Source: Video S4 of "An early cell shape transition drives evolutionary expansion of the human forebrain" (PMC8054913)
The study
The authors grow cerebral organoids from human, gorilla and chimpanzee stem cells and compare the shape, division and gene expression of early neural progenitor cells, before neurons are made.

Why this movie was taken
It is part of a set of live recordings of human and gorilla organoids used to follow individual progenitors. This one should be a human organoid (H9 embryonic stem cells, untreated), filmed from day 4 after neural induction. Cells are sparsely labelled with GFP from a Sendai virus (greyscale), so single cell outlines can be seen and most cells in the tissue are dark. SiMView light-sheet microscopy of a whole organoid, single panel, one image every 5 min. The printed clock is hours:minutes relative to a reference point chosen by the authors, running from -01:00 to 17:30. Scale bar 20 µm.

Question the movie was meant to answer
How do the shape and processes of the labelled progenitors behave over time, and what is the timing of their cell cycle?

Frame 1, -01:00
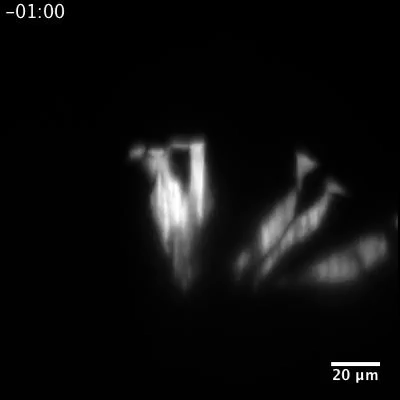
The film follows neural progenitors in a young human cerebral organoid, soon after neural induction. At this stage the tissue should be a pseudostratified neuroepithelium: tightly packed columnar cells span the wall from an apical surface, joined by junctions around a lumen, to a basal surface on matrix. In such epithelia, nuclei travel with the cell cycle (interkinetic nuclear migration), moving basally in G1, and returning apically before G2/M, when the cell rounds up and divides at the lumen. Sparse cytoplasmic GFP isolates a few cells from dark neighbours, so processes, nuclear position and the interval between divisions can be followed.

The labelled cells are elongated and polarised, roughly 50–60 µm long, with a swollen middle that probably holds the nucleus. On the flank, two slender cells each narrow to a thin neck and then flare into a triangular foot, while their other ends taper inward. The fan of cells converges at the tapered ends, so those are probably apical, with the feet spread on the outer, basal surface; the position of the first mitosis will test this. The brightest group contains several overlapping cells, including one with a broad, flat end. No clearly rounded mitotic cell is visible, so most labelled cells are probably in interphase.

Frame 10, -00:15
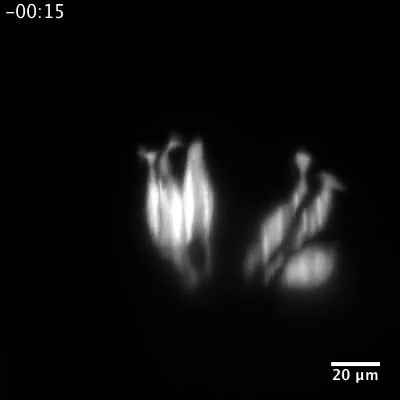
One progenitor on the outer flank is now rounding up, probably on entering mitosis. It was still spindle-shaped at -00:30, with a long process running outward, but within about ten minutes its cytoplasm gathered into a plump oval body, now roughly 20 by 15 µm, at the tapered side of the fan. This supports that side being apical: in neuroepithelia, nuclei return to the lumen in late G2 and actomyosin tension and osmotic swelling round the cell there for spindle assembly. Chromosomes are unlabelled, so a split into two daughters would confirm it. Its basal process was bright until -00:25 and has now fallen to background along its whole former path, so it has probably been withdrawn. Human neuroepithelial cells, in fetal slices and in older organoids, retract the basal process as they round (PMC5290330), unlike radial glia, which keep it.

The neighbouring interphase cell keeps its foot on the basal side while its neck lengthens and its body becomes more compact, perhaps an early apical shift. In the bright group, a dark oval opens between the apical processes, probably an unlabelled cell pushing them apart.

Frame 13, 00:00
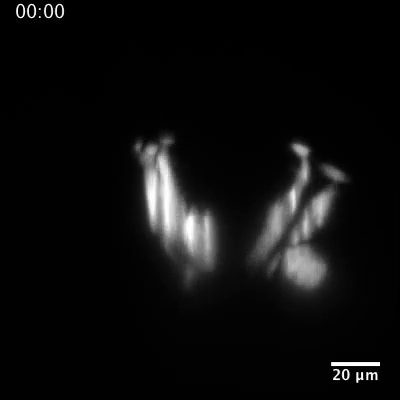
A second progenitor, the broad-ended cell in the bright group, has pulled its cytoplasm rapidly toward the apical side, probably on its way to mitosis. Its basal end first narrowed to a fine thread, then the visible edge dropped about 28 µm in 15 minutes, roughly 15 µm of it within one 5-minute step. Its neighbours barely shifted, so tissue drift is unlikely. This fits the fast apical phase of interkinetic migration in G2, which in zebrafish retina lasts about 14 minutes and depends mainly on actomyosin (PMC2791877). No thread remains above the body from -00:05, so the basal process has probably retracted, as in the first cell. The body now fills the dark oval I attributed to an unlabelled cell, which may simply have been a gap in labelling.

The first cell became nearly spherical by -00:10, about 17 µm across, strengthening the mitotic reading. No furrow is visible; clock zero may mark a stage of this division.

Next to it, the interphase cell's neck has thinned to a very faint link, but its flattened foot stays in place. Interphase cells here apparently keep basal contact that rounding cells give up.

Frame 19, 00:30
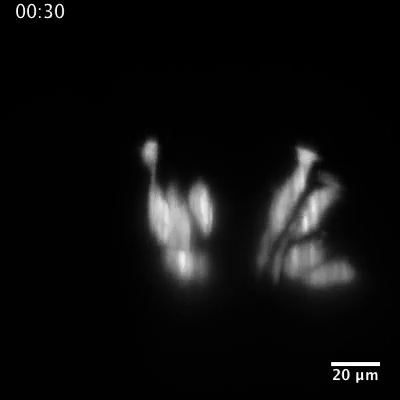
Two progenitors have now divided, confirming both mitoses. The rounded flank cell began to bulge at 00:05, a cleft was evident by 00:10-00:15, and two daughters lie side by side about 11 µm apart, so clock zero falls just before visible cleavage. They separated about 30° off the plane across the mother's long axis: nearer to planar than to stacked, but tilted in this view. Planar division would let both daughters inherit apical membrane and stay progenitors.

The second progenitor split at 00:10: a transverse gap opened between a more basal and an apical body and deepened to about a third of their brightness by 00:25. These daughters lie stacked along the apicobasal axis. That is unusual, because cleavage in most human neuroepithelial cells runs perpendicular to the apical surface (PMC5290330), so a tilted wall or viewing angle may contribute.

In the same group, another cell's basal end thinned and withdrew by nearly 20 µm, mostly after 00:20, probably another G2 apical movement. The outermost cell now connects its bulbous basal end to its body by a thread, showing how cytoplasm can shift without losing attachment. On the flank, the long-necked cell broadens basally and its foot again nearly meets its body.

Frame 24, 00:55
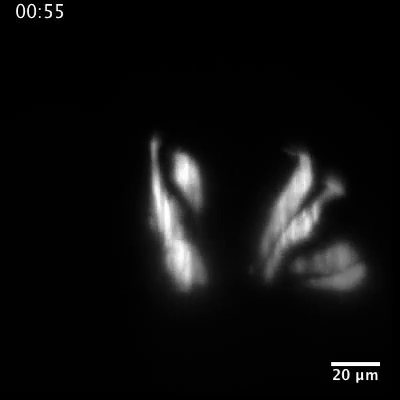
A third progenitor has drawn its cytoplasm apically, probably in late G2. This is the middle cell of the bright group, which I had flagged as starting to withdraw; its basal edge fell roughly 25 µm, most of it by 00:50, leaving a compact oval body at the apical side, where it overlaps the apical daughter of the second division. It will probably round up next, but no furrow is visible.

The flank daughters are re-elongating. Their bulk has moved outward by up to about 13 µm while thin tails point inward, as expected if they keep apical attachments while their nuclei start basally in early G1. In the bright group, the basal daughter of the second division also moves steadily toward the basal surface, about 13 µm since 00:30. Its leading end is blunt, with no thread ahead of it, so it is probably growing a new basal process rather than refilling an old one.

The outermost cell's basal bulb has emptied into a continuous slender process. On the flank, a thicker neck now joins the foot to its body, while that body shifts apically. The adjacent cell fills its own neck, probably as its nucleus moves basally.

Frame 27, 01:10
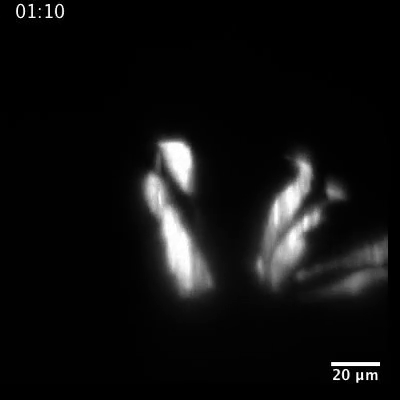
The flank daughters are rebuilding the columnar shape of interphase progenitors: both lengthen steadily basally, their bulk moving at least 9 µm until their basal ends leave the field, while thin tails remain on the apical side. This fits early G1, with regrowth of basal processes. In the bright group, the basal daughter rises about 5 µm further, and by 01:05, about 55 minutes after the cleft appeared, its end has reached the basal surface and spread flat, like its mother's. In older human organoids, daughters likewise regrow a basal process within an hour (PMC5290330).

The long-necked flank cell does the opposite. Its body shifts roughly 10 µm apically and its neck thins until only a faint thread joins it to the stationary foot, probably late G2. Its neighbour's basal part narrows as cytoplasm gathers lower, so my suggestion of basal nuclear movement there now looks doubtful.

A rounded body also advances basally beside the outermost cell's thread; overlap hides whose it is. The third progenitor has not visibly rounded up, so its expected mitosis remains unconfirmed.

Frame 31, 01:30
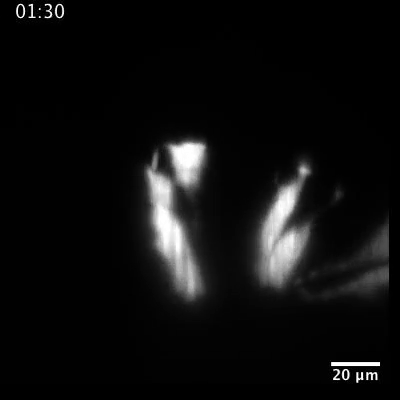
The basal daughter in the bright group is building a broad foot on the basal surface. Its basal edge no longer advances, but the end spreads to about 13-16 µm wide as the cell becomes a wedge, with only a faint apical tail. This fits G1, when cytoplasm and probably the nucleus sit basally. The body beside the outermost cell's thread also edges outward and flattens at its end, though its parentage is still hidden.

The two flank interphase cells move the other way. The long-necked cell's body becomes stouter as its basal shoulder falls about 7 µm. Its once-stable foot shrinks to a speck, mostly after 01:20. A thread is visible at 01:25 and has almost faded by 01:30, so the cell is probably draining and giving up its basal process before mitosis. Its neighbour's hooked basal end likewise shrinks to a small knob on a thin neck. Both may be in G2, but neither has rounded.

The third progenitor still shows no mitotic rounding; with its group remaining elongated, my late-G2 reading is weaker, although overlap could hide a division.

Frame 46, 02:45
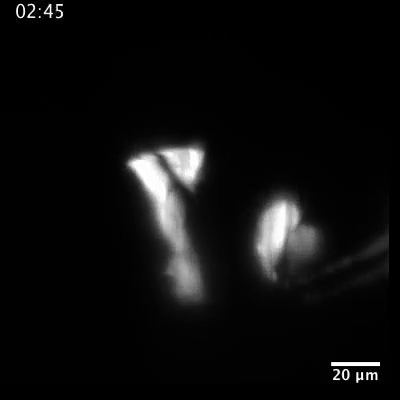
The long-necked flank progenitor has completed its apical movement and probably divided, supporting my G2 reading. Its foot disappears by 01:40 as the body gathers apically; by 01:55 the body is broad and blocky. By 02:20 a dim oval body and a small bright one flank the neighbouring cell, probably the two daughters, although overlap hides the cleavage. The dim one then rounds and shifts basally, as expected in early G1.

That neighbour keeps its basal knob until 02:20, then loses it by 02:30; its end falls roughly another 10 µm by 02:45, fitting late G2.

In the bright group, the third progenitor probably divides too. A compact body about 16 µm wide gathers apically at 01:50-01:55, then splits into two stacked lobes at 02:00, and by 02:15-02:20 a shallow cleft separates a basal part from an apical one. They blend into elongated cells from 02:25. The cleft is weaker than in the second division, so overlap could still mislead. Basally, the outermost body reaches the surface and spreads into a foot by 02:10. The wedge cell narrows as a dimmer foot fills in beside it, possibly its sister's, showing that neighbours share basal space.

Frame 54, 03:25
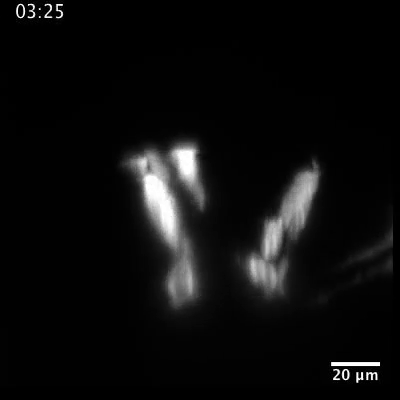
The long-necked flank progenitor's neighbour has probably divided too, soon after its apical movement. Its basal edge drops about another 6 µm by 02:50, leaving a broad, compact body; by 03:00 several smaller bodies lie there, some at the apical side. No furrow is resolved, and the earlier division's daughters overlap them, so the pairs cannot be assigned. From 03:00, two bodies elongate outward, their leading edge advancing about 13 µm in 25 minutes and ending in a thin tip. That fits early G1 daughters rebuilding or refilling basal processes. Others stay apical, so sisters may leave the lumen at different times, easing crowding there.

In the bright group, the outer cell's cytoplasm shifts apically: its basal shoulder falls about 8 µm, mostly after 03:00, leaving a small foot on the surface. This resembles the earlier G2 shifts, but it has not rounded. Beside it, the dim foot recedes from the shared triangle, leaving the bright wedge roughly half the triangle's former width, with a longer apical tail. Basal space is therefore still being redistributed.

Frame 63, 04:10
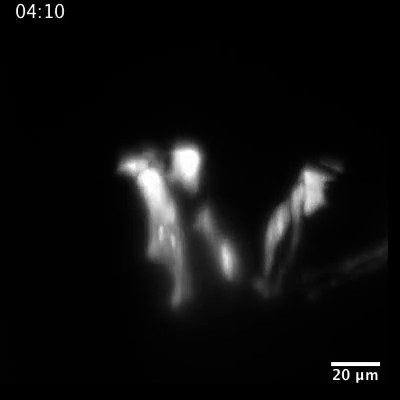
The flank progenitors are now spreading out along the apicobasal axis, as expected in G1. The outer member of the pair reaches the basal surface: a small foot appears at its tip by 03:30, and the body behind ends in a broad, blocky edge by 03:50, though the persisting thin foot could belong to an overlapping cell. Behind it, two bodies slim into spindles trailing long apical tails, so cytoplasm, and probably nuclei, move outward without losing apical contact.

One apical body leaves the cluster sideways from 03:30, shifts about 8 µm basally by 03:50, then elongates along a new axis toward the bright group. By 04:10 a faint basal process seems to extend from it, possibly guided between unlabelled neighbours.

In the bright group, the wedge's foot spreads from about 11 to 15 µm by 03:55-04:00, then returns to about 11 µm, showing a labile basal contact. The outer cell's cytoplasm refills toward its foot rather than rounding apically, so my G2 reading there now looks doubtful. The apical oval beside it narrows into a long tail.

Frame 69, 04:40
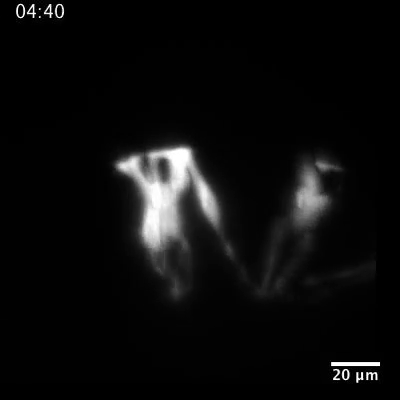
The progenitor that moved away from the flank cluster has now become a slender cell spanning most of the wall, its bulk advancing basally as expected in G1. A continuous process links it to the wedge cell's side by 04:15, and its swollen body, probably carrying the nucleus, then travels roughly 24 µm outward. By 04:40 a thread above reaches the wedge's foot, while a long tail below converges with the flank cells' tails. My earlier "leaves the cluster" therefore applies only to its body; its apical end apparently stayed anchored.

On the flank, the inner spindle thins by 04:35 to a tail, its cytoplasm probably joining the blocky body basally, though defocus may add to the dimming.

In the bright group, thin basal endfeet form an almost continuous sheet from 04:20, over a dark oval that may be an unlabelled neighbour. The cells' basal parts narrow into necks and their apical parts become faint strands, concentrating cytoplasm mid-wall; no mitotic rounding is visible.

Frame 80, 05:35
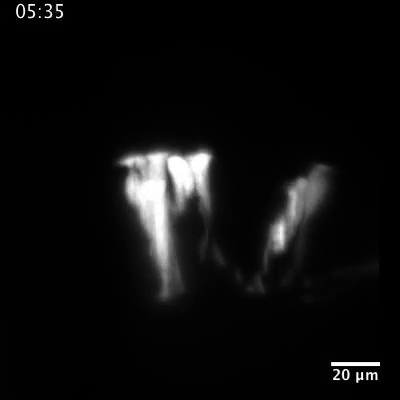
The progenitor that moved across the wall has finished its basal journey, probably in G1. Its body advances about 15 µm outward, reaching the basal surface by about 05:00, and by 05:35 its end has spread into a triangular foot about 9 µm wide. Its long apical tail becomes beaded and kinked from 05:15, probably a stretched, thinned attachment, though I cannot exclude breakage. The wedge cell beside it likewise concentrates basally.

In the bright group, a rounded dark space about 10 µm across opens near the apical surface by 04:50, bowing a labelled process, and is gone by 05:10 as that process straightens. An unlabelled neighbour, possibly mitotic, may have passed through. The brightest cell fills apically, then tapers without rounding.

On the flank, the blocky body slims and joins the foot. A bright body appears where the inner spindle had thinned, mostly between 05:10 and 05:15, then shifts about 5 µm apically. My earlier idea that this cytoplasm had joined the blocky body is therefore doubtful; refilling or a refocused cell could explain it. If it is a recent daughter, G2 seems unlikely so soon.

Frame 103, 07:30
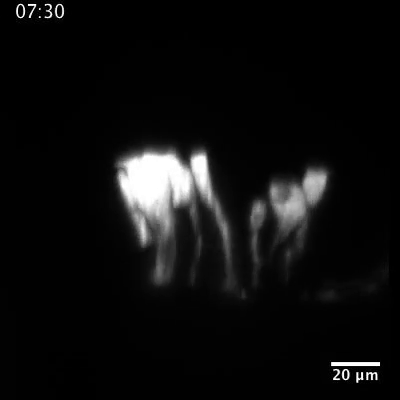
Most labelled progenitors now hold their bulk near the basal surface while thin processes span to the apical side, as expected in G1 or S phase. In the bright group, cytoplasm leaves the apical half, which fades, and packs beneath the basal surface, mostly between 06:15 and 07:10. No apical rounding or division is visible. The wedge cell, about 7 hours old, has therefore probably not divided again; the first flank daughters lie largely outside the field, so they cannot be judged.

The progenitor that crossed the wall keeps its body basal while its kinked tail refills from 05:55, becoming smooth and reaching the apical side by 07:10. Breakage is therefore unlikely. Its neighbour, the wedge cell, also shows a fine apical thread.

Apically, two labelled processes bow around a dark oval roughly 7 by 12 µm at 06:40-07:10, then close again, probably as another unlabelled cell moves through.

On the flank, the low bright body is gone by 06:15 as bulk collects basally, weakening any G2 reading. A slender cell with a small bulb appears after 07:10, perhaps a basally moving cell. The broad body beside it curves around a dark sphere, either an unlabelled neighbour or its nucleus.

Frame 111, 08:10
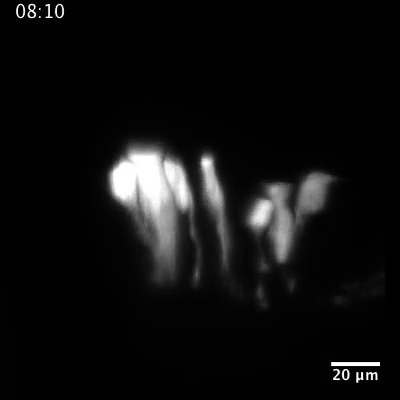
Several progenitors are shifting cytoplasm within cells that stay anchored, and two are beginning to move it apically. On the flank, the broad body becomes a spindle: by 07:55 a narrow neck separates it from a basal foot that stays put, and its lower edge reaches well toward the apical side by 08:10. The cell that crossed the wall narrows to a small basal knob as its widest part slides roughly 10 µm apically. Both could be starting a G2 return, but early mixed movements, including crowding in S phase, look similar, and neither has rounded.

The small flank bulb fills to about 9 by 13 µm, mostly after 07:55, while its apical process thins and beads. It does not advance, so my basal-movement suggestion is weaker. The dark sphere disappears by 07:45, favouring a passing unlabelled neighbour over a nucleus.

In the bright group, the outer cell compacts into an oval body near the basal surface as its apical tail dims. That position argues against the usual apical mitosis.

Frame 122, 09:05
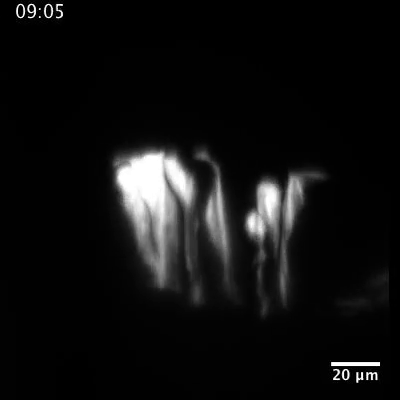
The progenitor that crossed the wall is moving its bulk apically, probably with its nucleus, which strengthens the possible G2 return. Its basal end empties mostly between 08:30 and 08:45, leaving a thin, hooked process to a faint foot, while its widest part settles mid-wall, roughly 10-15 µm further in. It remains elongated, so mitosis has not begun, and crowding could still explain the shift.

The broad flank cell does the reverse: after 08:45 its narrow neck fills into a blunt basal body and its apical part thins. My possible G2 return there now looks wrong. Beside it, the small bulb slips about 4 µm apically without dividing. The outermost flank body slims, its foot stretches into a flat strip along the basal surface, and an apical process becomes traceable.

In the bright group, the compact outer oval re-elongates from 08:30, supporting interphase rather than basal mitosis. The wedge cell's apical thread thickens while its body stays basal, showing that cytoplasm can redistribute without obvious movement of the whole body.

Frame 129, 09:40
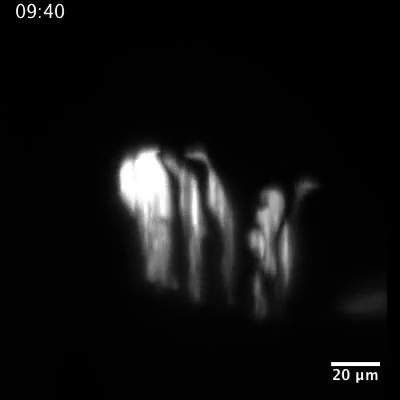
The outermost flank progenitor is now sending its cytoplasm, and probably its nucleus, apically. Its widest part travels roughly 20 µm inward, mostly between 09:10 and 09:30, while a thinning neck still leads to its basal foot. This speed fits a G2 return, but the body remains a spindle, so mitosis has not begun.

The progenitor that crossed the wall does the reverse: its bulk slides about 10 µm basally and refills the hooked process, so my G2 reading there now looks doubtful. The wedge cell's basal end empties as labelled cytoplasm increases mid-wall and apically. A bright streak appearing there at 09:15 may be its filled process or an overlapping cell, so its own apical shift is only probable.

On the flank, the broad body extends a blunt end apically by 09:30 and becomes notched basally, perhaps pressed by an unlabelled neighbour; the dimming bulb slips several micrometres inward. In the bright group, the outer cell again compacts basally as its apical tail fades, arguing for reversible interphase crowding rather than division.

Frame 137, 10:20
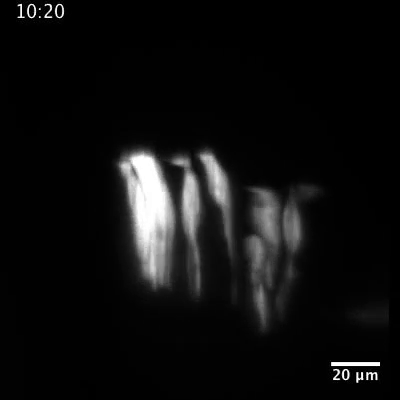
Neighbouring progenitors are exchanging positions across the wall: three shift basally while the bright group fills apically, so crowding probably contributes alongside any cell-cycle-driven movement. The progenitor that crossed the wall fills its hooked process and brings its bulk to the basal surface by 09:55, absorbing or hiding the old foot by 10:15. This supports rejecting its G2 return. The wedge cell bulges mid-wall at 09:55, then reverses, its widest part moving about 5 µm basally by 10:15 as its apical half thins. The outermost flank body also returns roughly 9 µm basally and becomes a compact oval, so my G2 reading there now looks doubtful. Reversals like these match zebrafish retina, where nuclear movement is random for most of the cycle apart from brief directed moves around division (PMC2791877).

In the bright group, the outer cell's basal oval collapses into a slender process with a small foot, mostly after 10:05, while labelled cytoplasm fills the group's apical half. This may be a G2 return, but overlap hides its body.

The broad flank cell loses its notch and spreads a basal foot, as if a neighbour had moved away. No mitotic rounding is visible.

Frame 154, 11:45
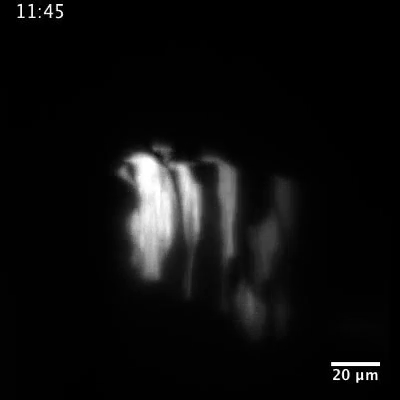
The wedge cell has carried its bulk to the apical half and back without visible rounding, arguing for reversible nuclear movement in interphase. By 10:50 it is a compact spindle, its widest part about 15 µm more apical and a thin neck reaching its basal foot; between 11:00 and 11:15 the foot refills, and by 11:45 only a fine apical tail remains. The progenitor that crossed the wall makes a smaller excursion, then fills into a column while keeping its hooked foot. Both probably yield to neighbours, although overlap could hide a division.

On the flank, the small bulb moves roughly 15 µm apically by 10:50, becoming a bright oval. A faint seam appears by 11:15, but no clear daughters separate, so G2 return or mitosis is only possible. The broad cell then shifts apically; the flank's dimming may reflect defocus.

In the bright group, cytoplasm bulges apically on the outer side while a thin process holds the basal foot, strengthening the possible G2 return there. A small new foot also appears basally after 11:00, its parent cell hidden.

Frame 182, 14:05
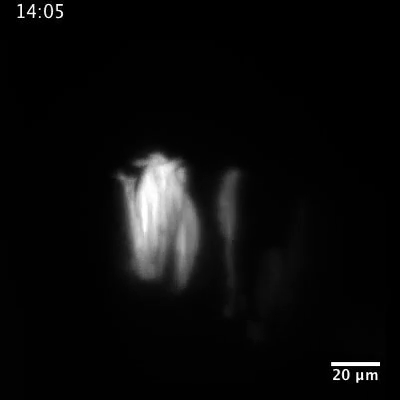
The wedge cell is moving its bulk apically again, and this may be a G2 return. It stays basal with a thin apical process until 12:30, becomes a spindle by 12:55, and by 14:05 its widest part lies roughly 15 µm further in, with the apical process filled. An earlier excursion reversed, and the cell has not rounded. Born at the 00:10 division, it is about 14 hours old with no clear second mitosis, suggesting a longer cycle, though overlap with the bright group could hide one.

The progenitor that crossed the wall behaves like an interphase cell: its column drains into a basal oval by 12:30, while a thin apical process persists and its hooked foot disappears.

In the bright group, an outer apical bulge at 13:40 disperses by 14:05 as parallel processes become distinct, weakening the G2 reading there. The outermost foot gains a traceable process.

On the flank, the apical oval persists to 13:20 without rounding or clear daughters, so mitosis there looks doubtful; the whole flank then dims together, probably through defocus.

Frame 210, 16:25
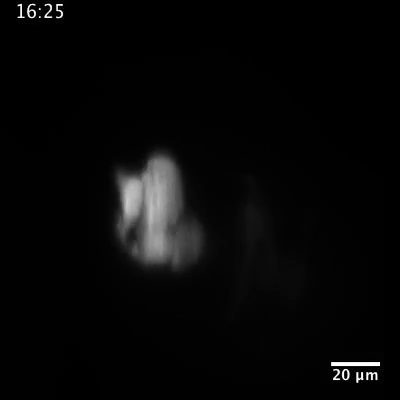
The wedge cell has probably completed a G2 return. Its column still reaches the basal side until about 16:10. By 16:25 that part has dimmed to background and a plump body about 12 by 18 µm sits at the group's apical edge, resembling the earlier pre-mitotic cells, which also lost their basal process as they rounded. Born at the 00:10 division, it would be approaching mitosis at about 16 hours, though no furrow is visible, and overlap or focal change could mislead.

The outermost cell stays anchored while its cytoplasm moves both ways. Its basal end fills by 14:30, then drains until its foot looks isolated at 15:15. A hooked process rejoins it by 15:40, and by 16:25 a compact basal oval has thin strands below. This again favours interphase shuttling, although a broad apical bulge at 15:40 in the bright group, gone as a distinct shape by 16:00, could be a hidden division.

The progenitor that crossed the wall remains a spindle without rounding, then fades, probably through defocus, so its next mitosis may be missed.

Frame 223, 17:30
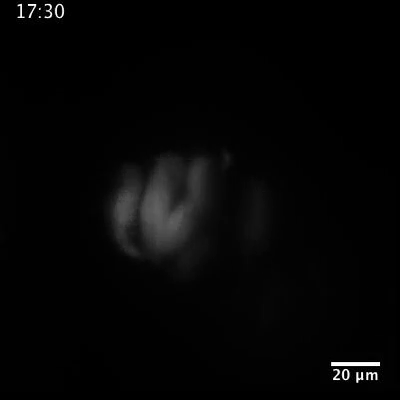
The wedge cell has probably divided after its apical return, the best evidence here for a second mitosis. Its compact body becomes mottled and longer at 16:35, a seam appears at 16:40, and by 16:45 a rounded body lies basal to a smaller apical one. Like the pair at its own birth, they are stacked along the apicobasal axis. The basal body then lengthens outward, and by 17:15-17:20 a column reaches nearly to the basal surface, as expected of an early G1 daughter regrowing its basal process. From the cleft at 00:10 to this one, the cycle lasted about 16.5 hours. That is short beside the mean of 36 hours, minimum 23, reported for neuroepithelial cells in human fetal slices (PMC5290330), although it is one cell, the cleft is shallow, and the cell ran beside bright neighbours for hours.

Nearby, part of the bright group's broad basal end drops about 20 µm between 16:35 and 16:45, leaving a narrow neck and broad apical body. This resembles a fast G2 movement. By 17:20 an oblique bright body and a cleft appear there, perhaps another division or an overlapping cell.

The outermost cell loses its basal point, compacts, then shifts apically without dividing. Fading, probably partly defocus, leaves the flank cells' next mitoses untimed as the film ends.

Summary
The labelled progenitors behave as a pseudostratified neuroepithelium: columnar cells keep contact with both surfaces in interphase while their bulk, and probably their nuclei, shift between them. On the flank, one cell rounded at the apical side by -00:15 and split into two daughters by 00:10-00:15, which then re-elongated basally. A bright-group cell divided at 00:10, a third progenitor probably near 02:00, and two more flank cells between about 01:55 and 03:00, each after a fast apical withdrawal. From 03:00 to 05:35, probable G1 cells moved basally, trailing thin apical processes and spreading basal feet; by 07:30 most bulk was basal. From 08:10 to 14:05, cytoplasm moved back and forth without clear mitosis, so apical movement alone did not predict division. Crowding by unlabelled neighbours probably contributed. The wedge cell, basal daughter of the 00:10 division, gathered apically by 16:25 and probably divided at 16:40-16:45. By 17:30 the labelled cells were dim and less resolved.

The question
The movie answers the shape question clearly. Progenitors are elongated, with feet and swollen bodies (-01:00), narrow to threads as bulk shifts (00:00-01:10), lose their visible basal process and round for mitosis (-00:15 to 00:10), then re-elongate, one daughter regaining the basal surface in about 55 minutes. They remain largely columnar, with thin apical processes (04:40, 09:40).

It answers cell-cycle timing only partly. Rounding to visible cleavage took about 25 minutes in the clearest division. One likely full cycle, from the cleft at 00:10 to the shallow one at 16:40, lasts about 16.5 hours. That is a single cell that ran beside bright neighbours for hours; neuroepithelial cells in human fetal slices averaged 36 hours (PMC5290330). Individual phases cannot be timed without nuclear or cell-cycle markers, and one movie gives no species comparison.

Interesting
1. Interphase bulk excursions reverse. The wedge cell moved apically and back between 09:40 and 11:45 without visible rounding. Crowding may displace nuclei outside G2, as in zebrafish retina, where movement is random outside brief directed phases (PMC2791877). I am fairly confident about the cytoplasm, less about the nuclei; tracking nuclei with a FUCCI or PCNA reporter, with and without mitotic block, would test this.

2. Basal contact seems to be kept in interphase and given up for mitosis. The flank foot that looked isolated at 00:00 and 01:10 was still joined by a faint thread, whereas no signal remained along the basal path of either cell that divided near 00:10. This matches retraction and regrowth seen in older human organoids (PMC5290330). I am fairly confident, but cytoplasmic GFP could miss a very fine fibre; membrane-targeted GFP at higher resolution would test it.

3. Divisions appear clustered: two clear and up to three probable by about 03:00, then no clear one until 16:40. Labelled cells may be related and partly synchronous. My confidence is low, because the sample is small, overlap hides divisions, and the flank fades before its next round; multicolour lineage tracking with nuclear labels would test it.

